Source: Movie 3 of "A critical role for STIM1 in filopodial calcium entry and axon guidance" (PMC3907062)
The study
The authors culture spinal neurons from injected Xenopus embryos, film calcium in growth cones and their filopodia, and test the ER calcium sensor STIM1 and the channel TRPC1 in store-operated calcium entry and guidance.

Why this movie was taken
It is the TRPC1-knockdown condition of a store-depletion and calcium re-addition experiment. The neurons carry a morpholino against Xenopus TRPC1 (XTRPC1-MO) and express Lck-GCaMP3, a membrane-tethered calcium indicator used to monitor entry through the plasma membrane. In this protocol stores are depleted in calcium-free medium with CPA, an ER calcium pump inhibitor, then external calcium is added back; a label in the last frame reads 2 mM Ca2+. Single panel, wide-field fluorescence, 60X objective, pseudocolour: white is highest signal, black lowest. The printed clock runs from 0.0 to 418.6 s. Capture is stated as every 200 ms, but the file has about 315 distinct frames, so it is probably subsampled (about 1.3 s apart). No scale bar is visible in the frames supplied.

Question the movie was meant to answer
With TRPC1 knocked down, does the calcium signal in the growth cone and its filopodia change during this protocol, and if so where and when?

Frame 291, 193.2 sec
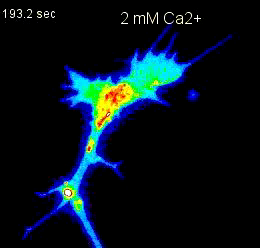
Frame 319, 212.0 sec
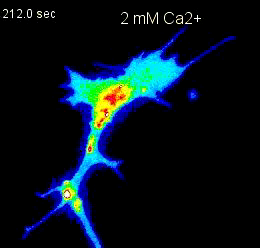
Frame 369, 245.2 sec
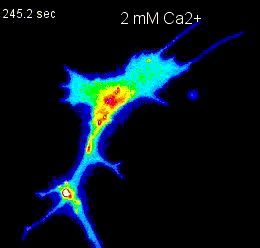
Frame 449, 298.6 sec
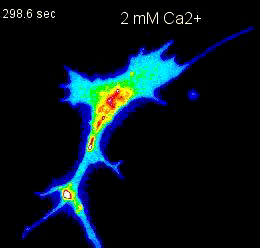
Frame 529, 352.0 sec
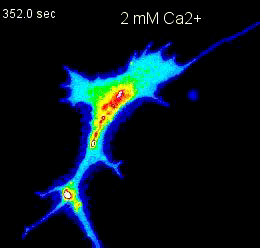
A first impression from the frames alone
The growth cone edge becomes smooth and much less motile after calcium returns, although the indicator shows no surge. Seen: until about 200 s the margin is remade continually, with the veil lost, arm corners gained and lost, lamellar notches opened and filled, and a row of short spikes along the front margin. By 212-245 s those spikes are gone and the front margin is a smooth concave line. From about 250 to 400 s the arm keeps nearly the same outline, and most remaining change is in filopodia and inside the core. Known: growth cone motility has an optimal calcium range, and calcium can alter actin turnover, myosin activity and adhesion. Inference: restored external calcium may stabilise adhesions or damp lamellar turnover through entry too small or too local to raise bulk Lck-GCaMP3, or external calcium may act from outside on adhesion molecules. Spontaneous stabilisation after polarising, or slow recovery from calcium-free stress, would look the same.

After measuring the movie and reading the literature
One growth cone arm retracts, then goes still
In one TRPC1-knockdown nerve growth cone, a spreading arm began to shrink about 15 seconds before the film marks the return of calcium, shrank fastest just after the mark, and then barely moved for over three minutes; with one cell and no matching control, the cause cannot be named.

A growth cone advances by spreading thin lamellae, some of which retract while others are kept. This report rests on one arm of one TRPC1-knockdown cone. The control that would decide the cause, a knockdown cone left without calcium, was not filmed, so the cause is untested.

What is seen: in calcium-free medium the cone builds one large arm, from about 1110 to 2450 pixels in 150 s. The arm then shrinks to about 1990 pixels and stays nearly still. Its turnover falls from 269 to 64 pixels per 5.3 s, and it falls at all three thresholds. A step at 201 s describes the whole cone far better than a steady decline, and the trend before calcium was upward.

Two parts of the first description need narrowing. It is not the whole outline: at the middle threshold the left lamella and the front margin did most of their quieting by 120 s, long before the calcium label at 173.3 s. At other thresholds some of their falls come late, so this is firm only in part. And the smooth front edge resembles the one the cone started with, although the later spikes do vanish.

Timing cuts both ways. The arm's net area change turned negative 13-18 s before the label, but loss peaked 4 s after it, with a small rebound of protrusion at the same time. Such closeness by chance is about 2%, a figure chosen after seeing one trace. When calcium truly reached the cell is unknown.

There is no sign of a surge. The arm brightens while shrinking, but its integrated signal is level, as when membrane is packed into less space. The same measure doubles in Movie 1, and the paper's fluo-4 data for this knockdown are flat (Figure 2D).

Does it repeat? In 0 of 2 other calcium-return movies, but both were already quiet. One wild-type cone in constant calcium quiets gradually, and one knockdown cone in constant calcium stays lively, so external calcium alone is not enough to still such a cone.

The paper measures filopodial calcium, turning and growth, not edge motility. Spontaneous lamellar cycles are ordinary in growth cones, and calcium-linked retraction and adhesion are known at the front of migrating cells. Most likely this arm's retraction began by itself and the cone settled, perhaps hastened by the fluid exchange. A role for calcium remains a minority possibility, and one cell cannot settle it.

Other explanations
1. Restored external calcium, by entry too small to see or from outside on adhesion, ends lamellar turnover (about 25%). For: loss peak 4 s after the label and lasting stillness. Against: net loss began first, no bulk signal rise, no step in 0 of 2 other re-addition cones (weak, both quiet), and 1 of 1 knockdown cone in constant 1 mM calcium stayed motile. Untested: calcium-free control, internal chelation, other divalents.
2. The fluid exchange itself, flow or CPA dilution (about 13%). For: coincidence in time. Against: no image jolt in Movie 3. Untested: sham exchange.
3. Light or slow imaging stress (about 9%). For: the bead fades throughout, 1 wild-type cone quiets gradually. Against: abrupt here, and Movie 6 stays motile.
4. Display, focus or threshold artefact (about 3%). For: neurite turnover also drops at threshold 45. Against: the arm falls at all three thresholds, neurite falls little at 25 and 65, neurite sharpness and brightness are steady, and the change is visible by eye.

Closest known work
Nearest opened: PMC8158756 (passages), a review: calcium pulses at the front of migrating cells stimulate myosin and nascent adhesions; it cites Tsai and Meyer 2012, titled as calcium pulses controlling local cycles of lamellipodia retraction and adhesion (not opened). Same: retraction followed by stabilisation. Differs: non-neuronal cells and detected pulses; here no pulse was detected. 
PMC4713067 (opened passages): DRG growth cone lamellipodia cycle spontaneously, mean period 86.5 s in control. Same: protrusion then retraction. Differs: cycles recur; this arm stays still over 200 s. 
PMC5428229 (opened passages): loss of STIM1 or ORAI1, or SKF96365, reduces ruffling in U2OS cells, so entry supports edge activity, opposite to the first reader's idea. 
PMC3907062 (opened): same movie, motility not measured. 
PMC4870373: abstract only. 
What is left as new: only the timing of one arm's retraction and stillness around calcium return in a TRPC1-knockdown cone, n = 1. The search covers titles and abstracts of open papers only; older growth cone calcium work was not opened.

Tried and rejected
Hidden calcium transient in the arm: rejected as the reading of its brightening, since integrated signal is flat while area shrinks; a transient hidden by membrane loss is not strictly excluded. Jolt, drift, defocus, threshold: none explains the arm's step. Common response to re-addition: not found in Movies 1 and 2, weak because both were quiet. 60-px tile scan: falls beyond log2 -1 occur in Movies 1 (6 of 14 tiles), 2 (1 of 12) and 4 (2 of 19), 0 of 12 in Movie 6, and 11 of 20 in Movie 3; those in Movie 1 follow its jolts at 139-145 s, so the scan was used loosely. My first draft called the early quieting of the front and left lamella plain; a check shows it depends partly on threshold, and the claim is narrowed. Spikes in turnover in Movies 1 and 4 were not read as motility (jolts or signal changes). Movie 8 as a calcium-removal test: unusable, jumps and dim edges.

